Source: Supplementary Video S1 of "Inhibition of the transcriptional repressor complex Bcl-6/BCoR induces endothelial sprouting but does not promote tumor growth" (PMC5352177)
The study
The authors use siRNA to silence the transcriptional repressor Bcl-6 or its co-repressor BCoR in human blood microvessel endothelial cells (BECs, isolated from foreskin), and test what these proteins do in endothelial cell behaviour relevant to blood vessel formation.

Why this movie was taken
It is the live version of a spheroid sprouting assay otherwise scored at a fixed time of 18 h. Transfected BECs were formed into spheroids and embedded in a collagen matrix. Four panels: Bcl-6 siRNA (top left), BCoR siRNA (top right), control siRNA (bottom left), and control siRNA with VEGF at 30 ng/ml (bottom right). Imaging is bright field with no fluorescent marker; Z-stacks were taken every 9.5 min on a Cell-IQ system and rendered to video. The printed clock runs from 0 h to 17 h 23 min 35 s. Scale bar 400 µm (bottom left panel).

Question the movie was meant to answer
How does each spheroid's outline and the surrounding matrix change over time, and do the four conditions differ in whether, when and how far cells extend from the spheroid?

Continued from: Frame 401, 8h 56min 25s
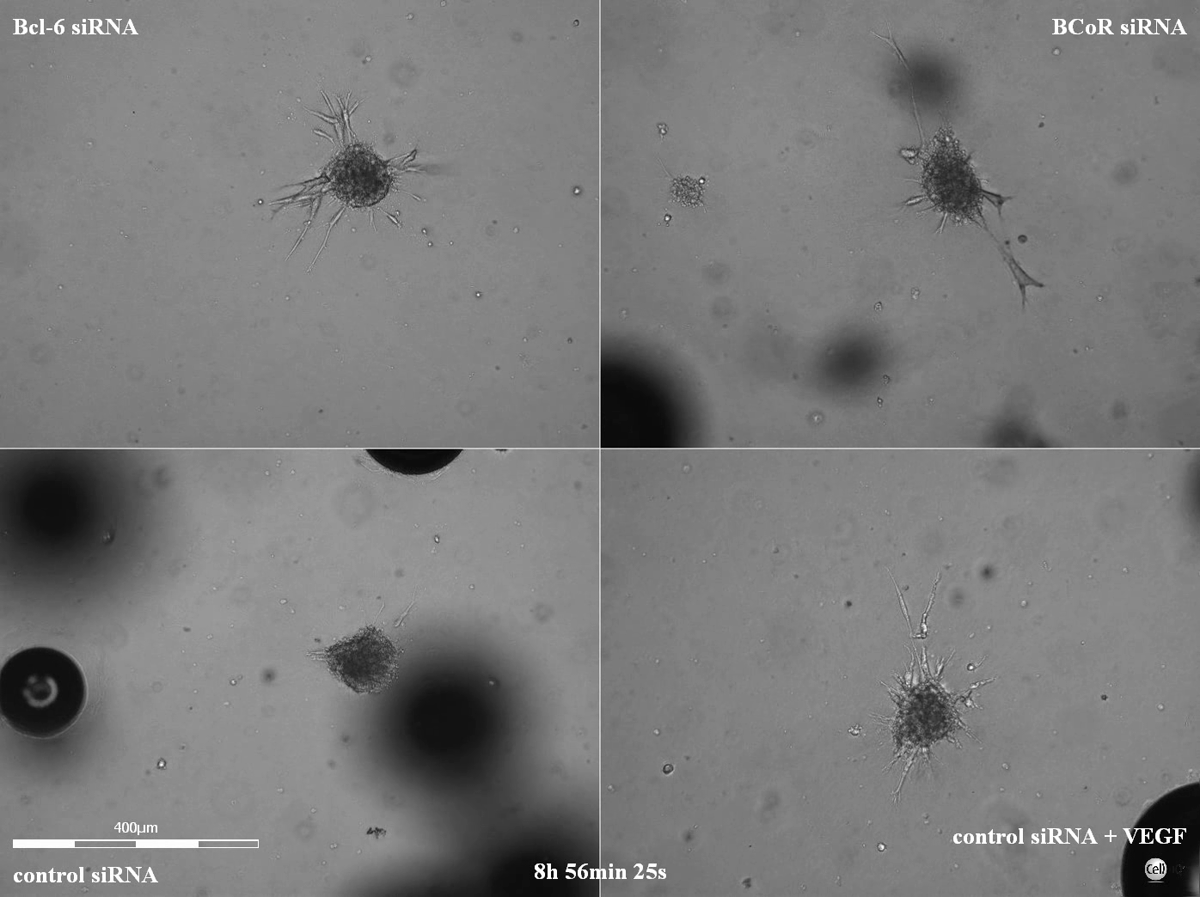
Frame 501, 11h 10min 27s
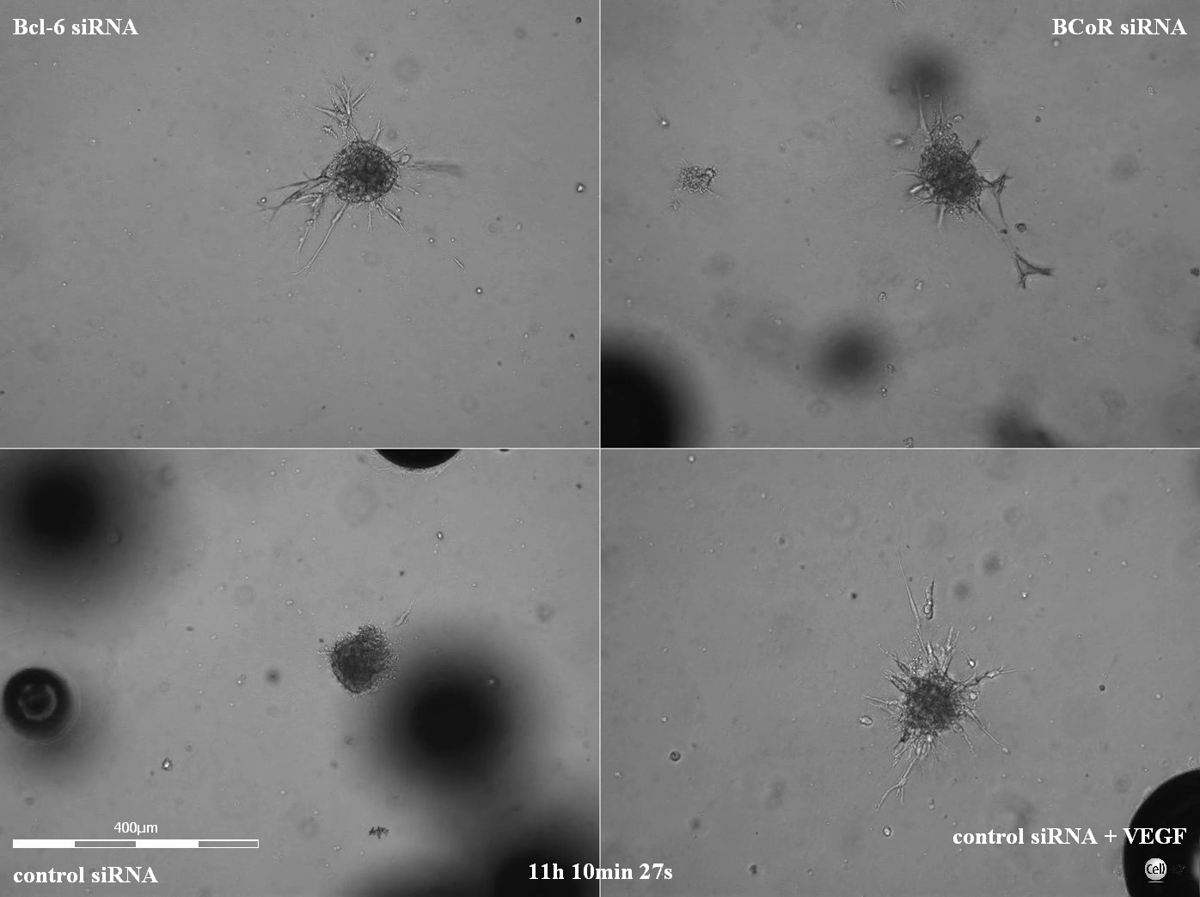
The endothelial cells are dividing roles differently across the spheroids. With VEGF, sprouts now radiate from most of the surface: the lower one gains roughly 35 µm and forks near its tip, and thin processes extend on other flanks. The two polar leaders diverge in behaviour. One draws its front in by about 25-30 µm and thickens into a bright, rounded rear, so even stimulated leaders retreat. The other holds its reach and, from about 9 h 30 min, extends a fine tail that meets the sprout behind it, so a lost link can be rebuilt.

The BCoR-silenced leader barely advances, gathering into a compact, three-pronged body at the end of a long, very thin thread to the spheroid. Probably its rear is being stretched faster than followers fill in. A neighbouring side sprout branches toward this thread. The outlying cell on the opposite side moves to the limit of view by about 10 h 15 min, while the process behind it stays and thickens.

The left and lower Bcl-6-silenced sprouts gain roughly 20 µm, and the upper one fans into branches.

In the control, the tuft shrinks by about 10 h and the spheroid becomes rounder, while the outlying spindle persists: unstimulated protrusions are not being stabilised here.

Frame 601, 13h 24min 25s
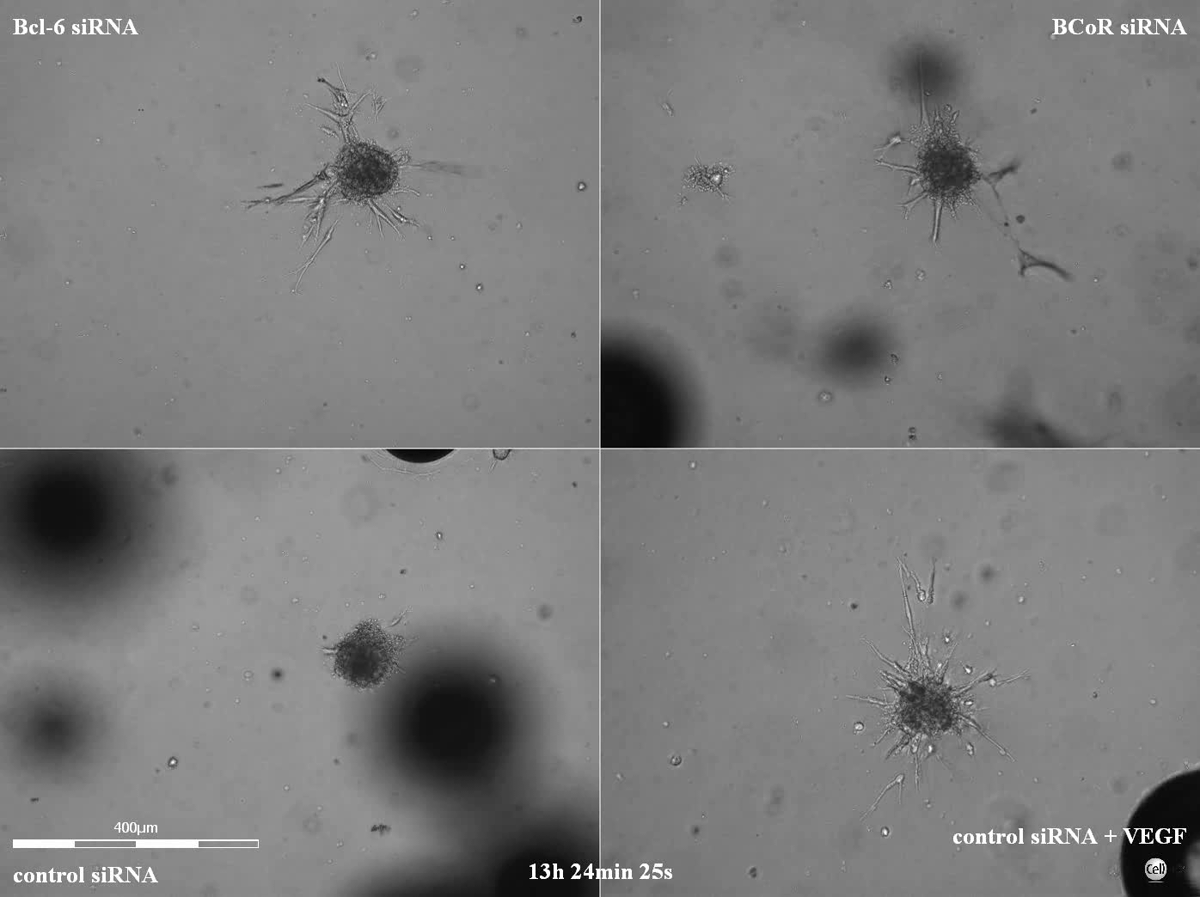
Endothelial cells are renewing their advance by changing shape and releasing their rears rather than simply lengthening existing sprouts. The BCoR-silenced leader resolves its three prongs mainly into one long process, extending about 40 µm, so one adhesive front probably won and the others were withdrawn. Its fine thread still runs to the spheroid. A new shaft also thickens on the lower flank.

With VEGF, the rounded polar leader becomes two bodies: two fronts grow from one rear from about 11 h 20 min, and two cells lie apart by about 13 h 05 min, the outer one having regained about 40 µm. They could be daughters of a division or stacked cells that separated; no cleavage is resolved. The linked neighbour holds. The lower leader gains about 30 µm but separates visibly from its base. Bright rounded bodies multiply around this spheroid: they could be contracted, dividing or dying cells. The one left by the side process has stayed rounded or blebbing for about 5 h, favouring injury or death there.

Bcl-6-silenced left and lower sprouts gain roughly 25 µm; the lower one withdraws its rear by about 11 h 50 min and becomes a separate spindle.

Control cells extend short processes opposite the persistent spindle, clearest from about 12 h 55 min, so delayed probing remains possible without added VEGF, but no long sprout forms.

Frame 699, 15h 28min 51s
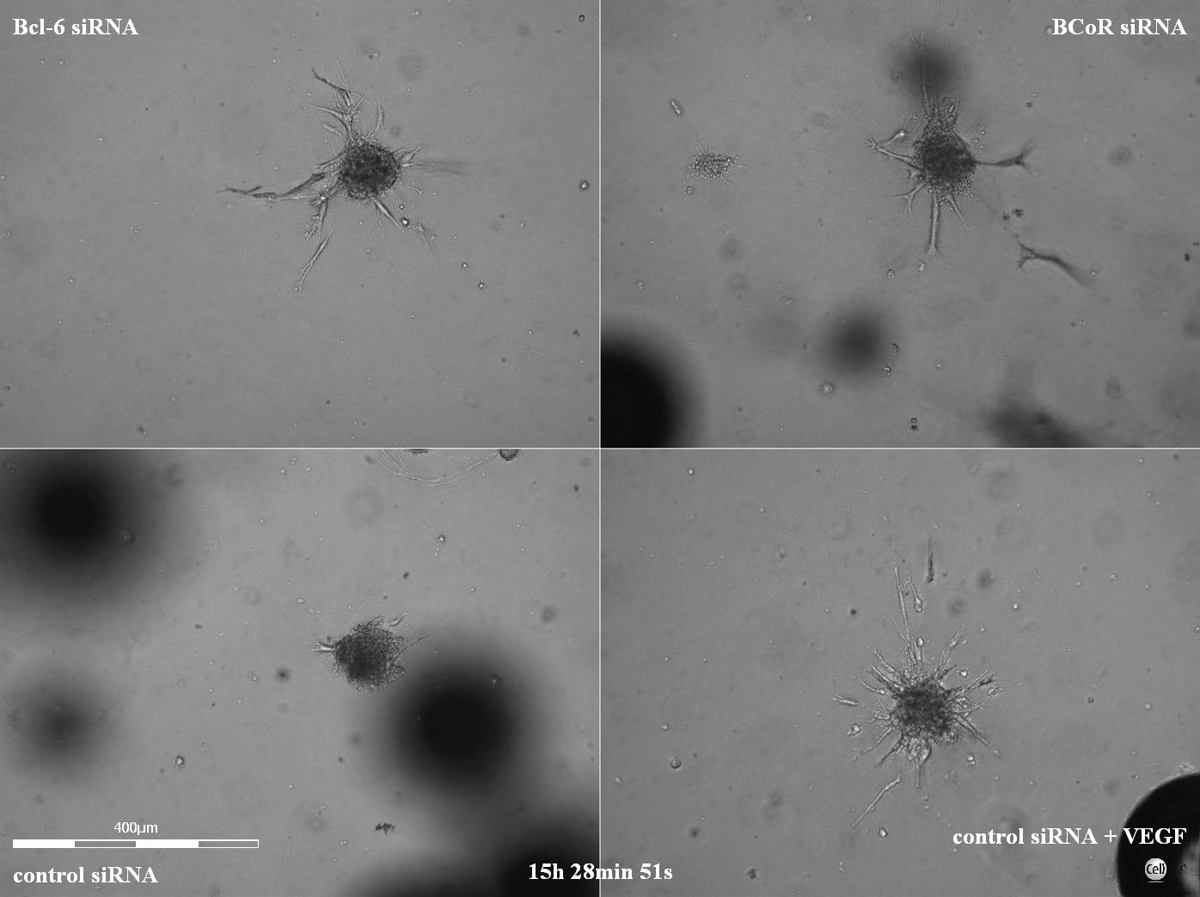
Endothelial cells are increasingly advancing as separate bodies, and the control is joining in late. Its short processes opposite the spindle thicken into a tapered sprout that gains roughly 25 µm, clearest from about 14 h 22 min, and a thin process on the other flank lengthens to about 65 µm. My 11 h statement that unstimulated protrusions were not being stabilised no longer holds: loss of Bcl-6 or BCoR, or added VEGF, may speed invasion rather than switch it on.

With VEGF, the two newly separated polar cells part ways: the outer one travels about 35 µm farther as a spindle, while its partner drops back slightly. The neighbouring leader keeps a thin link to its base. The lower leader elongates, and a side process becomes a separate spindle. Rounded bodies remain numerous, and the one from the earlier side process is still rounded after about 7 h with no division seen.

The BCoR-silenced leader's tip gains about 35 µm although its connecting thread becomes incomplete, so a continuous tether is probably unnecessary for advance. Two other sprouts extend about 30 µm.

The left Bcl-6-silenced sprout also gains about 35 µm, resembling spindles in file, as if followers use the leader's track.

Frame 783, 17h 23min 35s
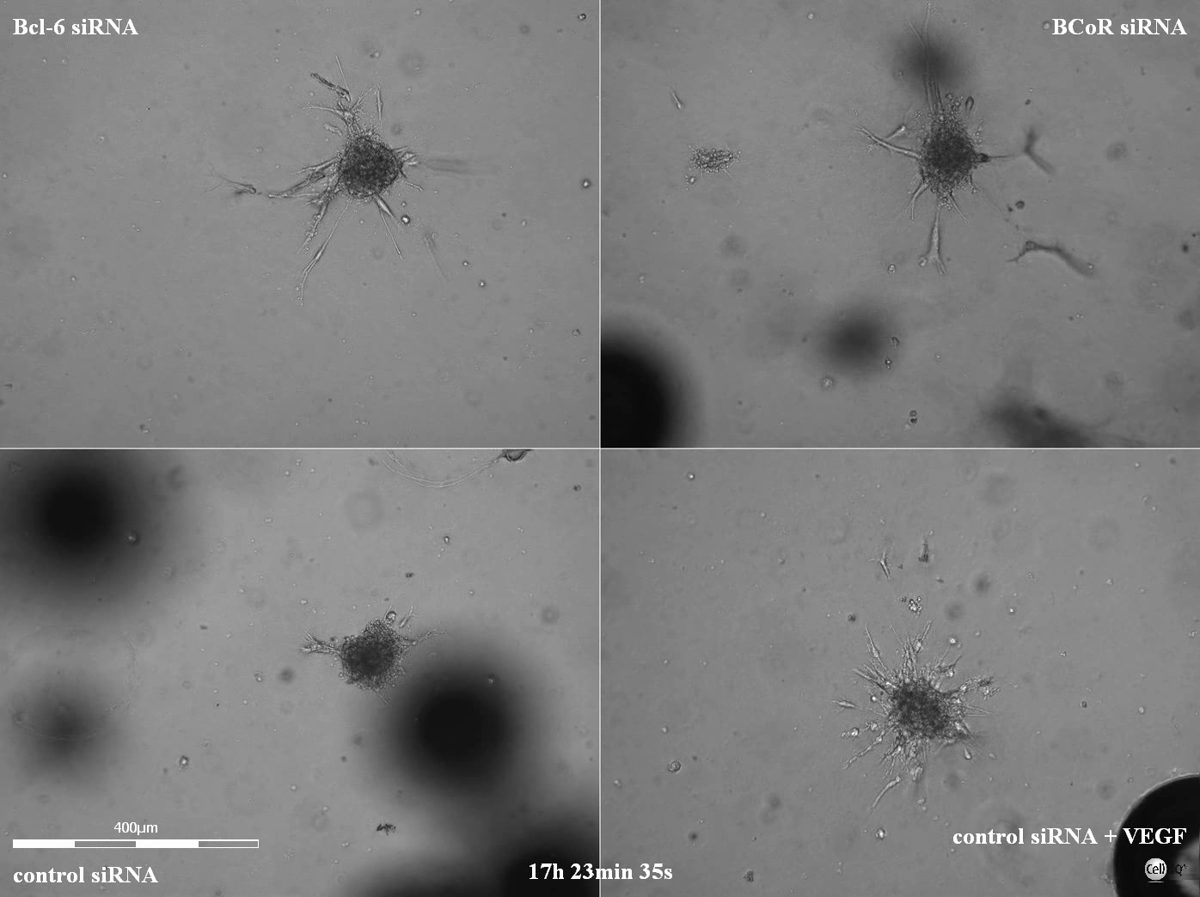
The endothelial cells keep remodelling their sprouts close to the assay's usual 18 h scoring time. The control's late sprout gains roughly 25 µm and thickens into several processes, steadily rather than in a burst, yet stays far shorter than the longest sprouts elsewhere.

With VEGF, the polar cell that had dropped back collapses by about 15 h 58 min into a cluster of bright blebs that never respreads, most simply read as cell death. Independently, the leader beside it releases its tail by about 16 h 10 min and moves off as a free spindle. The lower leader shortens by about 50 µm, while two other upper sprouts stand out.

The BCoR-silenced side sprout draws out to a thread between a forked cell and a dark lump at its base, perhaps gathered shaft. Its lower sprout gains about 30 µm and broadens into a forked tip; slender processes lengthen on the side of the first broken sprout; the distant leader holds. The leader of the left Bcl-6-silenced file separates by about 16 h 55 min, leaving its followers behind, and a thread links the lower spindle back to the spheroid.

Taken together, silencing either gene gave early, long, relatively few sprouts, and VEGF gave many. This fits Bcl-6 and BCoR restraining invasion, though one spheroid each cannot establish it, nor identify their target genes.

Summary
Endothelial cells invade collagen by extending protrusions, gripping the matrix and pulling their bodies forward, while neighbours follow or lose contact. Sprouting was already under way at 0 h, when the knockdown spheroids had the most obvious processes. Within the first 40 min one leader had parted from each knockdown spheroid, and by 2 h 43 min the VEGF-treated surface bristled. By 6 h 42 min the BCoR-silenced leader was about 125 µm out on a thinning shaft, and the VEGF polar sprout had two long processes. Near 8 h a detached Bcl-6-silenced cell came back to its spheroid and extended again. Sprouts then forked, retracted and re-extended. The control released one spindle by 4 h 28 min but otherwise mainly probed until about 13 h, then built short sprouts. By 17 h 24 min several leaders were visibly detached. Advance probably reflects protrusion, adhesion and contraction outpacing retraction. Proteolysis and signalling were not visible, no division was unambiguous, and a missing link could lie out of focus.

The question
Partly. The conditions differ: the control carries only short tufts and one free spindle at 6 h 42 min and 13 h 24 min, and reaches only about 70 µm from its edge at the end. The farthest cells reach roughly 200 µm with Bcl-6 silencing and VEGF, and 260 µm with BCoR silencing, but several of these are detached. Attached VEGF sprouts are numerous but shorter. Onset in the knockdowns precedes the movie (0 h), so its timing is unresolved. Bright field shows no clear collagen remodelling. The result fits Bcl-6 and BCoR restraining invasion, but one spheroid per condition and no VEGF-treated knockdown leave generality and VEGF dependence open.

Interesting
First, leaders often outrun their followers, most clearly in the knockdown and VEGF spheroids, yet some reconnect or return, as the Bcl-6-silenced cell did near 8 h. Invasion may exceed junction strength without abolishing it. I am fairly confident of visible separation and return, less so of complete detachment. Labelled membranes and VE-cadherin imaged in three dimensions would test it.

Second, VEGF gives many short attached sprouts, while the knockdowns give fewer, longer ones; the Bcl-6-silenced spheroid is intermediate. Loss of repression may alter tip-cell selection or persistence rather than mimic VEGF. In Xenopus left-right patterning, BCL6 and BCOR repress a Notch-responsive gene (PMC13703134), but higher Notch output alone might be expected to restrain tip cells, so this link is a guess. Confidence is low; many spheroids, a Notch reporter and VEGFR2 inhibition would test it.

Third, bright rounded bodies gather around the VEGF spheroid and increase to the end, with few elsewhere. One stayed rounded or blebbing for about 9 h without dividing, and a polar cell broke into blebs near 15 h 58 min, which favours death for those two. Others could be contracted or dividing. Labelled nuclei with a live caspase reporter would separate these, and replicate spheroids would show whether VEGF causes them.

